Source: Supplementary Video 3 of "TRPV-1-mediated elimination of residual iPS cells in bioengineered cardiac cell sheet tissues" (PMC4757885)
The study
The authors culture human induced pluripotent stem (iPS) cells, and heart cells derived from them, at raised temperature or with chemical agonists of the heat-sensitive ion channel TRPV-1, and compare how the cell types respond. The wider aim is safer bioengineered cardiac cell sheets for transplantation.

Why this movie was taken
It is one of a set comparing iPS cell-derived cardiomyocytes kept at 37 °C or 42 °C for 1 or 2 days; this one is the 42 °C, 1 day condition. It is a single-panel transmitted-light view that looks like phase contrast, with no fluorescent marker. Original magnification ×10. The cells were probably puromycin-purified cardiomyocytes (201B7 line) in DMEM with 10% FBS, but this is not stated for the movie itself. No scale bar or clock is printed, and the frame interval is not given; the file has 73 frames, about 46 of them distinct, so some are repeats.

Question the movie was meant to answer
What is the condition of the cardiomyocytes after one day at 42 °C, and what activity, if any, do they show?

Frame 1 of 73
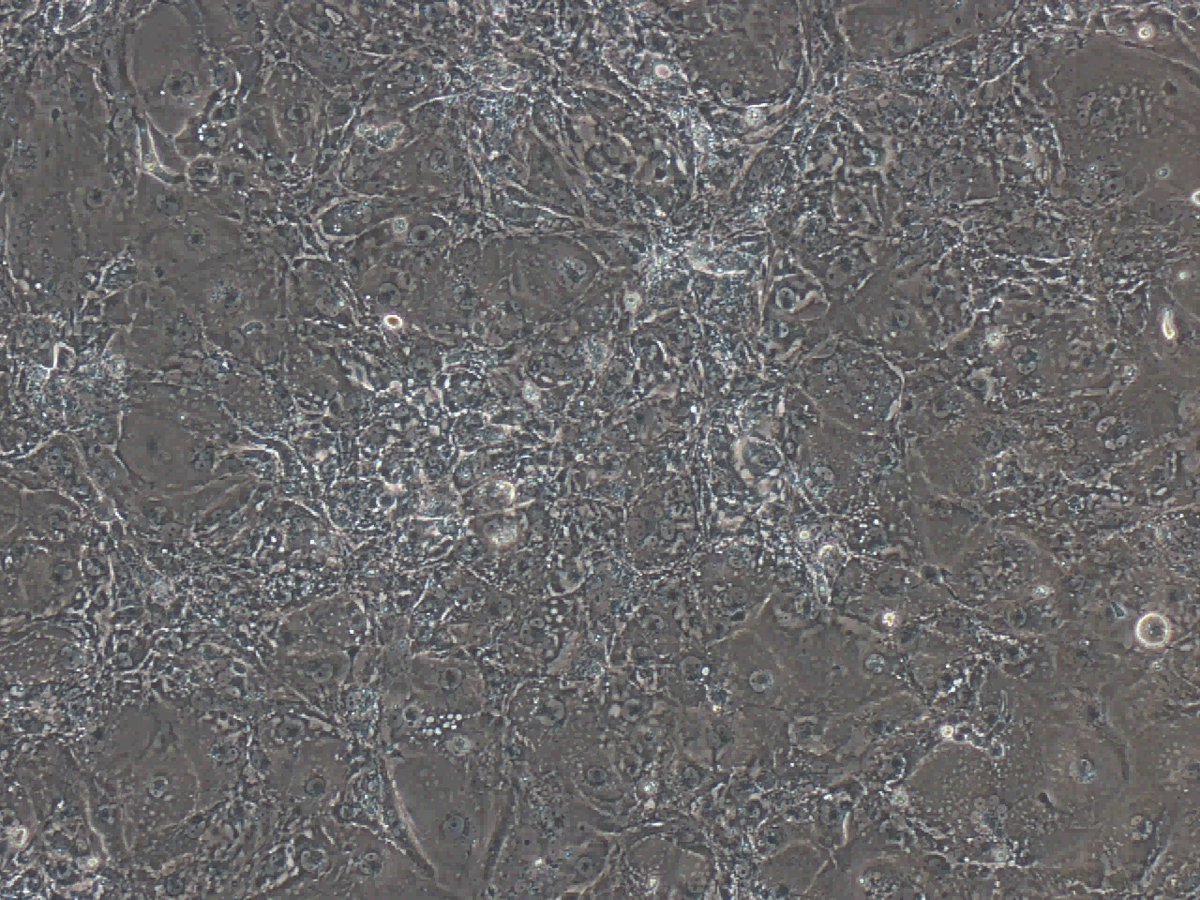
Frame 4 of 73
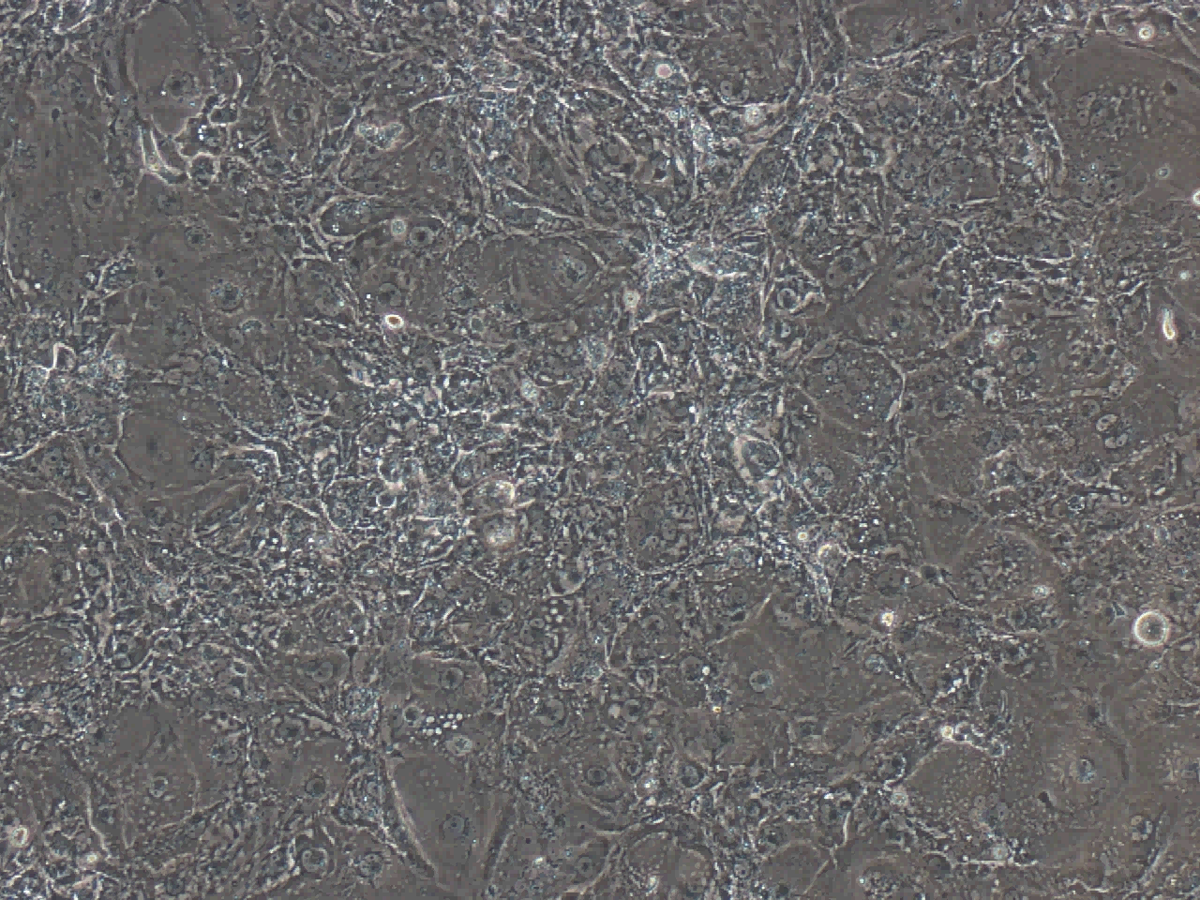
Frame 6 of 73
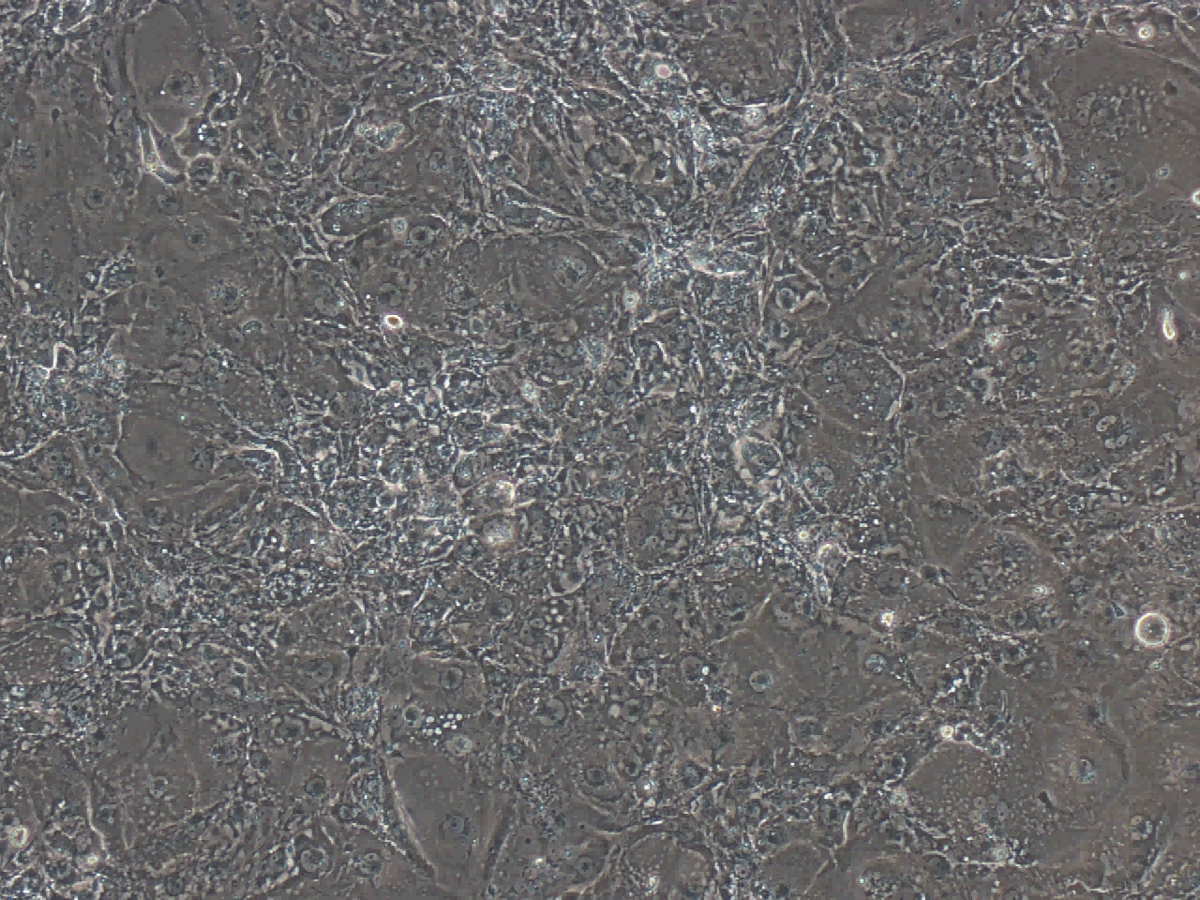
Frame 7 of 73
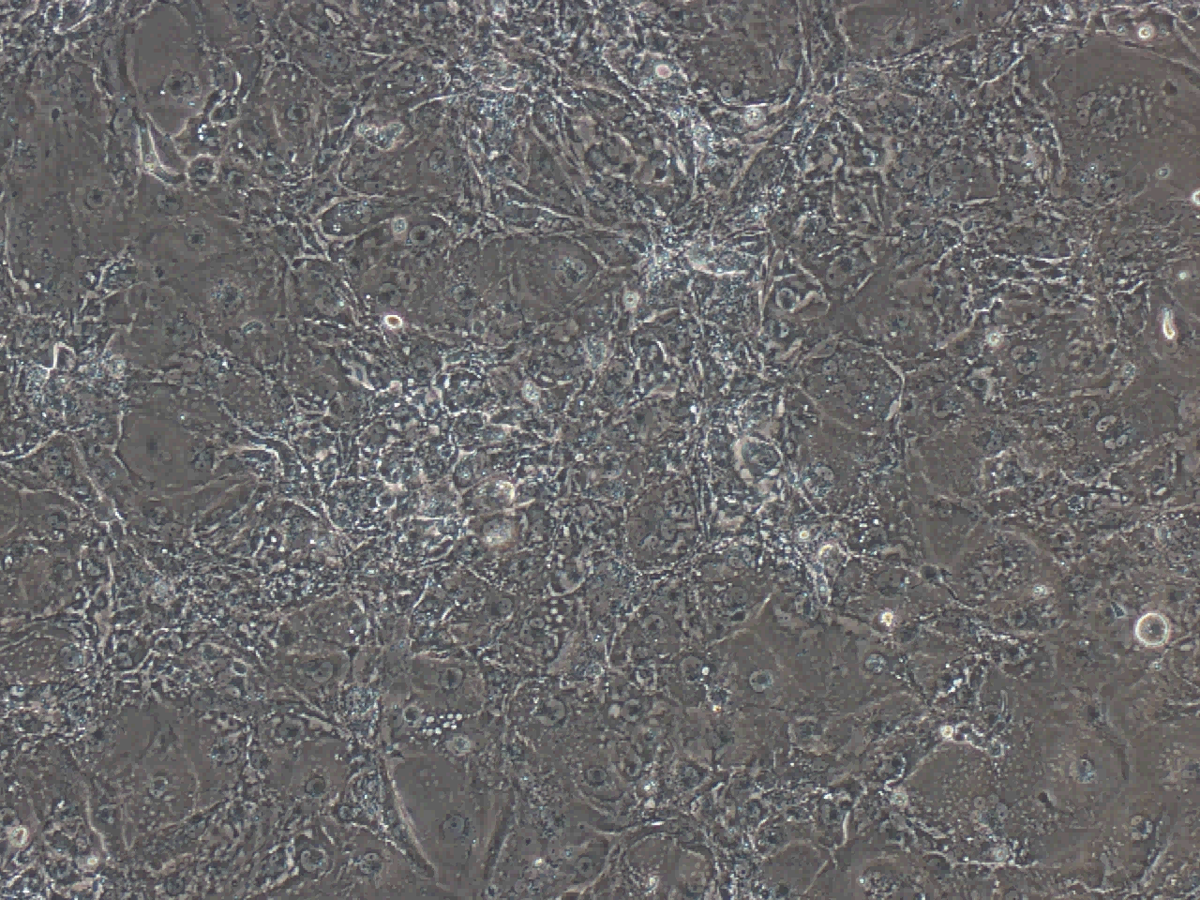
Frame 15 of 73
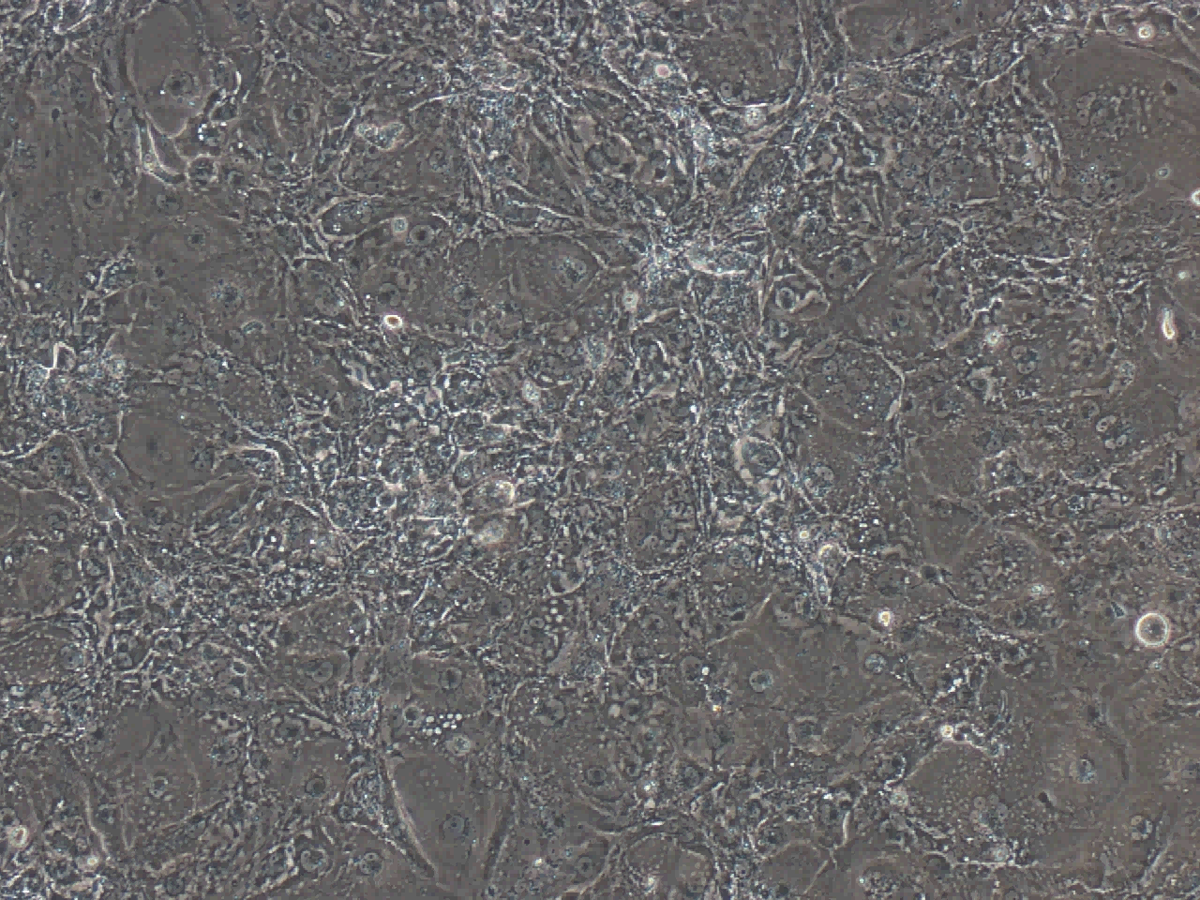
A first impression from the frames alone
Beat interval is longer after heat than in the 37 °C companion movies, although beat shape and size look normal. Peaks fall near frames 5, 30 and 54, so successive intervals are 25 and 24 frames. My summary of the companion movies gives about 25 frames after two days at 42 °C, but about 18 and 16 at 37 °C. Displacement is similar in all three beats and return is near complete, so any change lies in pacing more than in force. In established physiology, acute warming speeds pacemaking, so a slower rhythm would run against the simple expectation. It could reflect a lasting change in pacemaker currents or calcium clock, loss of the fastest pacemaker cells, or a culture cooling on the stage. Frame interval is not stated, about 27 of the 73 frames are repeats, and there is one field per condition, so this is only a lead.

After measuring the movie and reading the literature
Heated heart cells beat less often, briefly
In the two movies of heart cells filmed at the end of 42 °C culture, beats come about 25 frames apart against 16 to 18 in the two matching 37 °C movies, but with one movie per condition, no clock and no recorded temperature this may be ordinary dish or handling difference, and it is absent in the movies taken a week later.

What cannot be decided comes first. The movies carry no timestamps, stage temperature, replicate dishes or blocker, so whether heat caused the difference is untested.

Heart cells made from human iPS cells beat on their own, and acute warming normally quickens them (PMC10098744; atria in PMC10409711). The first reader noticed that cells filmed after a day at 42 °C beat less often than those at 37 °C. That is seen: in 2 of 2 movies at the end of 42 °C culture the interval is 24-26 frames (4 intervals), against 15-18 (6 intervals) in 2 of 2 matching 37 °C movies. The choice of onset threshold does not matter. In the main movie the layer contracts together at frames 5, 30 and 54, with no small or regional beat between.

Is the clock the same? The beat serves as a rough internal clock: sampling 1.5 times faster should widen it 1.5 times. Main-movie beats free of compression jumps are instead 2.3 frames wide, against 3.0 and 3.2 at 37 °C (2, 3 and 1 beats). The second 42 °C movie has no cleanly measurable width, and at a lower threshold two jump-crossed heated beats look wide. All files share length and jump spacing. A frame-rate difference is unlikely, not excluded. Stage cooling is also disfavoured: published cooling stretches the whole beat with its period, whereas here contraction falls to about 10 % of the cycle from 17-20 %. But no stage heating is described.

'Size looks normal' is not secure: displacement is larger than at 37 °C in one 42 °C movie and smaller in the other.

Against a lasting effect, the once-heated cells are the fastest of six movies a week later, 12.2 frames against 14.2. A reversible slowing fits, but so does ordinary variation: one movie per condition, and two against two separates fully by chance one time in six. Preparations differ widely in rate. I put ordinary variation at about 50 % and a reversible heat effect at about 27 %.

The source paper reports that beating continued, and that two days at 42 °C did not affect beating of cell sheets. Its figures show cell counts, mRNA and live/dead staining, not rate, and its legends give none. I found no paper measuring beat interval after a day or more at 42 °C. It is a modest lead: several dishes filmed with timestamps and logged temperature would settle it.

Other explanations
1. Reversible slowing of pacemaking by 1-2 days of heat, about 27 %. For: 2 of 2 movies; contraction not longer at half height, so the rest phase is what lengthens; gone at one week. Against: n = 1 movie per condition; recording temperature unknown; no electrical or calcium data.
2. Stage cooling of the 42 °C dishes, about 12 %. For: cooling slows hiPSC-CMs, and Methods name an inverted Nikon microscope but no stage heating. Against: under cooling the beat keeps nearly the same fraction of its period, 24-36 °C, whereas here it falls from 0.17-0.20 to about 0.10; in human and mouse atria cooling lengthens contraction. The width test is coarse and not clean in V4.
3. Different frame rates, about 8 %. Sampling V3 about 1.5 times faster should make beats about 4.5 frames wide; key-frame-free V3 beats are 2.3. V4 gives no clean width, so this check rests on V3. All files have 72-73 frames and the same 15-frame jumps.
4. Repeated frames, missed beats or codec artefact, under 3 %: no missed beat found; onsets threshold-stable.
5. Lasting pacemaker-current change or permanent loss of fast pacemaker cells: disfavoured, since V6 is the fastest of six, though a different field and probably a different dish. Supplementary Fig. 3a shows no obvious excess of dead cells at 42 °C, by eye; it does not identify pacemaker cells.

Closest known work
Nearest opened: PMC10098744: acute temperature change in hiPSC-CMs; rate rises with temperature (set range 24-40 °C). Same cell type and readout; differs in being acute, up to 40 °C, and of opposite sign. What would be new is only the interval after 1-2 days at 42 °C. Also opened: PMC10409711, atrial rate higher at 42 than 37 °C, acute; PMC5102382, hiPSC-CMs at 36 and 40 °C, late sodium current reduced, no beat interval in passages read; PMC6831300, rate varies with age and preparation (38±12, 52±12 bpm); PMC8289830, TRPV1 in hiPSC-CMs, no beat data in the keyword passages; its reference list names Zhao et al. 2021, J Cell Physiol, on TRPV1 and automaticity of ES-derived cardiomyocytes, which I did not open. PMC4514823: abstract only, TRPV1 in mouse ES-cardiomyocyte differentiation. None seen measures beat interval after a day or more at 42 °C.

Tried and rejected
Hidden or regional beats in V3: none found. An 8.8 px tile displacement in V4 at frames 35-41 was rejected as optical-flow failure, because raw steps there are tiny. The frame 4 jump in V5 is a one-frame near-rigid shift of the field (0.8 px) and was not counted as a beat. A claim that heat makes contraction briefer was dropped to a weak lead: it holds in V3 and V6 key-frame-free beats but cannot be measured cleanly in V4. Tile onset order was not interpreted, because key-frame jumps contaminate it. Literature searches found no direct match; they cover only open titles and abstracts.

